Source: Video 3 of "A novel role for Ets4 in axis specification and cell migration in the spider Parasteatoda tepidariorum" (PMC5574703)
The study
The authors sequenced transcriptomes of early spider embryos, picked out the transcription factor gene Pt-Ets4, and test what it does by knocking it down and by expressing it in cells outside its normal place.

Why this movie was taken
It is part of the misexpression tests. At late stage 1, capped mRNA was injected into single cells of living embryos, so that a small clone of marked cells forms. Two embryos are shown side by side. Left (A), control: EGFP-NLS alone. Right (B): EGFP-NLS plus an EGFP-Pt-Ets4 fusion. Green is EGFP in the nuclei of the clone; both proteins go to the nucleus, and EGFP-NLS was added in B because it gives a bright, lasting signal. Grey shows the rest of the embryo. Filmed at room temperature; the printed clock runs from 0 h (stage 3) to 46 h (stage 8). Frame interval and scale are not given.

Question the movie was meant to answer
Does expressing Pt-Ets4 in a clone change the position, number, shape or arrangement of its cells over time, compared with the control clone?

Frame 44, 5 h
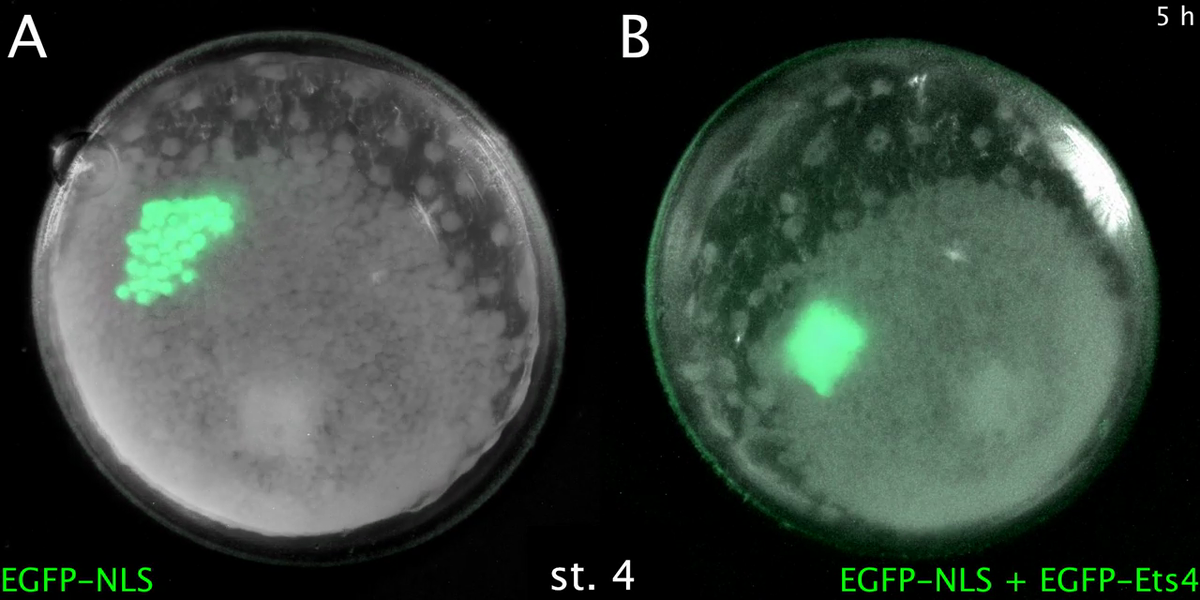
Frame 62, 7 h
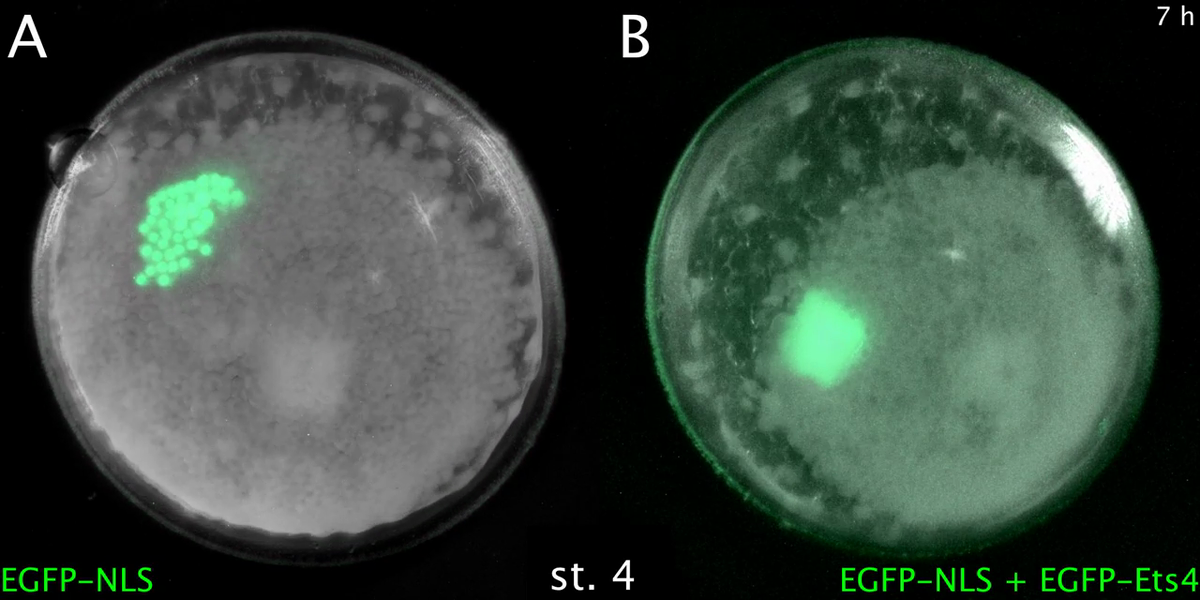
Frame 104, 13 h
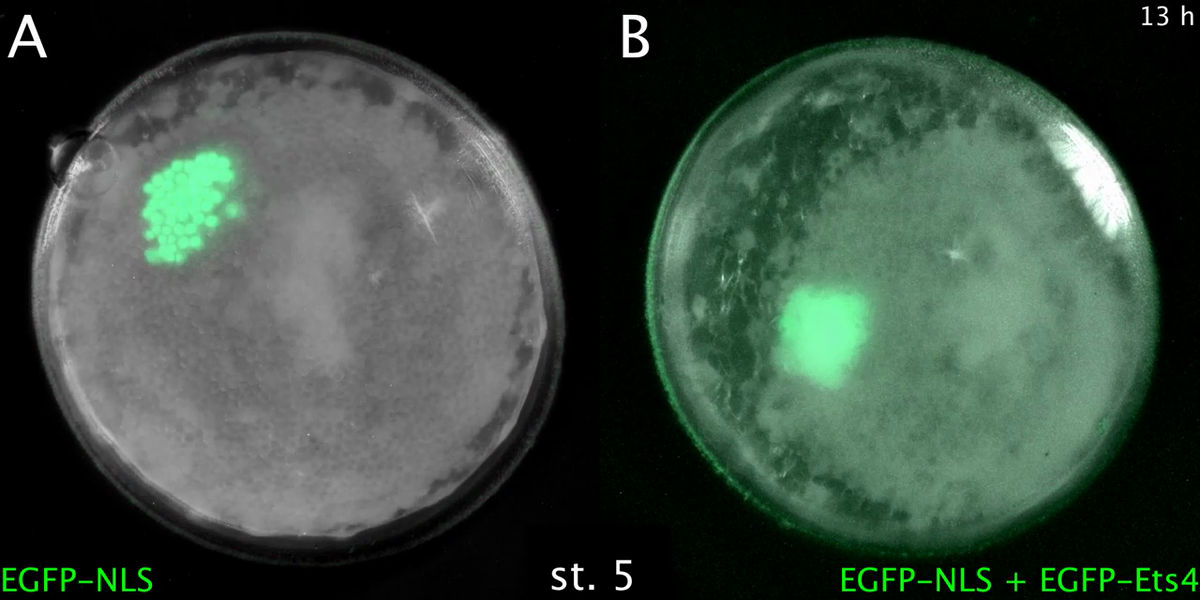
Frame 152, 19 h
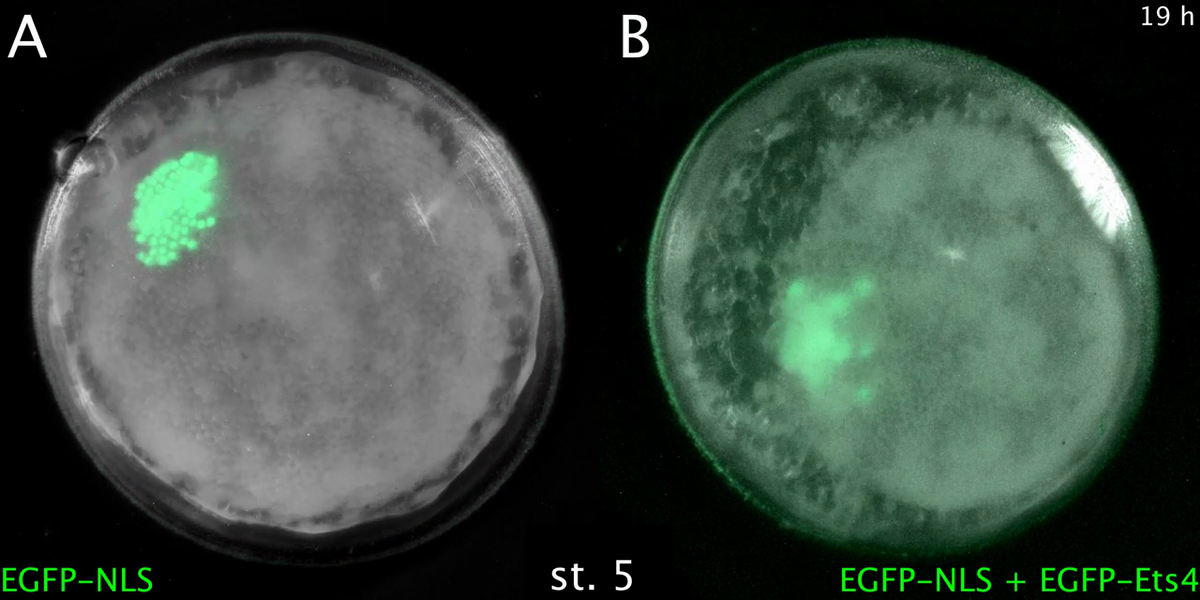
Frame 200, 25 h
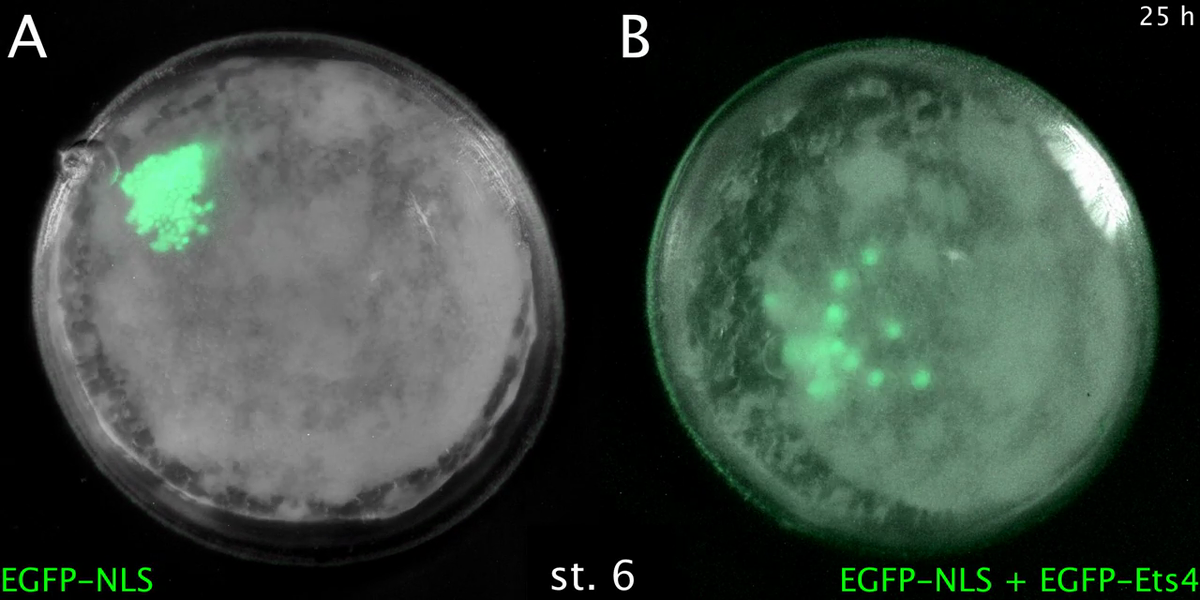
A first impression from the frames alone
About ten hours of stable clustering, then dispersal soon after the endogenous cumulus sets off. Seen: the Ets4 clone is a compact mass by 5 h, barely changes until about 14-15 h, then sends out lobes and resolves into separate cells by about 25 h. The onset follows the start of cumulus movement in the same embryo. Inference: Ets4 may make cells competent to gather and probably internalise, while leaving the epithelium-like mass needs a stage-dependent cue, a slow downstream programme, or falling Ets4 from decaying mRNA. One embryo cannot separate these.

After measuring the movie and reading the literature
Spider cells sink, wait, then scatter mid-gastrulation
Spider embryo cells made to express the gene Ets4 sink below the surface as a tight group, hold together for about eight hours in the one embryo with a clock, and then scatter at about the time its organizer cells set off, which the authors already reported.

No experiment here separates embryo stage from time since Ets4 expression, because every embryo was injected at late stage 1. What follows is therefore a description with a favoured, untested cause.

In the spider germ disc, cells forced to express the transcription factor Ets4 behave in two steps. The first reader's description holds. The clone in Video 3B shrinks as the disc condenses, is smallest from about 5 h, and then hardly changes: radius of gyration 30.9 +/- 0.3 px over frames 62-95. Its outline first grows beyond that noise at about 13 h, lobes follow, and single nuclei show from 17-18 h. The rest is nearer eight hours than ten. Large displacement comes later still, after about 23 h. The control clone stays whole.

In the same embryo the central thickening leaves its site between about 12.3 and 14 h, within an hour of the clone's first loosening; true sampling is 15 min. That coincidence is one embryo of one. About 30% of clone pixels are saturated during the rest, so movement inside the mass is hidden.

In Video 4, four of four Ets4 clones begin to widen during the labelled stage 5 and none of four controls does so before germ-band extension. Onset differs by up to 22 display frames among the four, and no cumulus can be followed there. Two of the four keep visible nuclei in early stage 5 while still together, which speaks against a purely optical plateau.

The interpretation is partly right. In Video 2, three of three membrane-marked clones constrict and sink early, so the compact mass has already left the epithelium; what comes later is loss of contact among internal cells. I favour, at about 55%, mesoderm-like cells released during a stage-5 phase, since clones express twist and hunchback and normal twist cells go from compact to spread over the same stages. My own test was mixed: mottling rises at 14-15 h in one disc patch but only from 19-20 h beside the clone. A slow programme or falling Ets4 remains open. A cue from the cumulus itself is less likely, because it moves away.

The sequence is not new. The paper states that the delaminated cells lost contact and spread when the cumulus started to migrate, and this movie's legend says the same; Fig 5 G shows it. Only the duration and the onset spread are added, hence a low score.

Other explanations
The timing rivals overlap, so their odds are not exclusive of one another.
1. Slow programme timed from Ets4 expression (about 35%): stage and elapsed time are fully confounded. The sibling spread fits this, or imperfect staging, equally well.
2. Specific signal from the departing cumulus (about 10%): coincidence within 1 h in 1 of 1 embryo, but the cumulus moves away from the clone. In 1 ptc RNAi embryo, whose cumulus does not leave, disc mottling still rises (about 5 to 7 by frame 140 and 9 by 180). That embryo has no Ets4 clone, and the same measure barely rises in the 1 control embryo (5.5 to about 7), so this is weak.
3. Falling Ets4 (about 10%): Ets4 RNAi cumulus cells disperse in stage 5 (text; Fig 2; mottling rises earlier than in control), so loss of Ets4 can loosen a group. Protein cannot be measured: EGFP-NLS shares the channel and is saturated.
4. Plateau partly optical (about 40% that some loosening is hidden): saturation and scattering by the overlying epithelium (Fig 5 A-B legend). Against: Video 4 clones F and H keep resolvable nuclei in early stage 5 and are still together (2 of 4); E and G are too blurred to judge.
5. Splice, drift or exposure change: rejected; only regular frame doubling and no background step.

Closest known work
Nearest: PMC5574703 (source, opened): same embryo, same sequence, same link to cumulus departure. Left as new: only numbers (about 8 h plateau in 1 embryo, onset spread in 4).
PMC4618530 (opened): Latrodectus and Cheiracanthium; cumulus cells internalise first as a group, migrate while other mesendoderm internalises, and disperse at the rim. Same kind of group-then-disperse behaviour in normal cells; no Ets4.
PMC4982120 (opened in passages): germ-disc condensation in the same spider; no Ets4 clones.
PMC9535882, PMC9353575, PMC11083766 (search results only, not opened): early Parasteatoda transcriptomes; no clone timing in the openings returned.

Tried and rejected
Blob tracker for the cumulus (locked onto glare), replaced by fixed sites along the visible path. First Video 4 segmentation was contaminated by text and rim, giving false jumps in controls; redone with masks. High-pass search for nuclei separating under the glare before 10 h: none resolved, but saturation limits it; it does find separated nuclei at frames 138-148. Splice and exposure check: frame doubling only. Mottling as a marker of general internal spreading: mixed in Video 3, clear in the two RNAi embryos but weak in the Video 1 control, so not a sound clock.

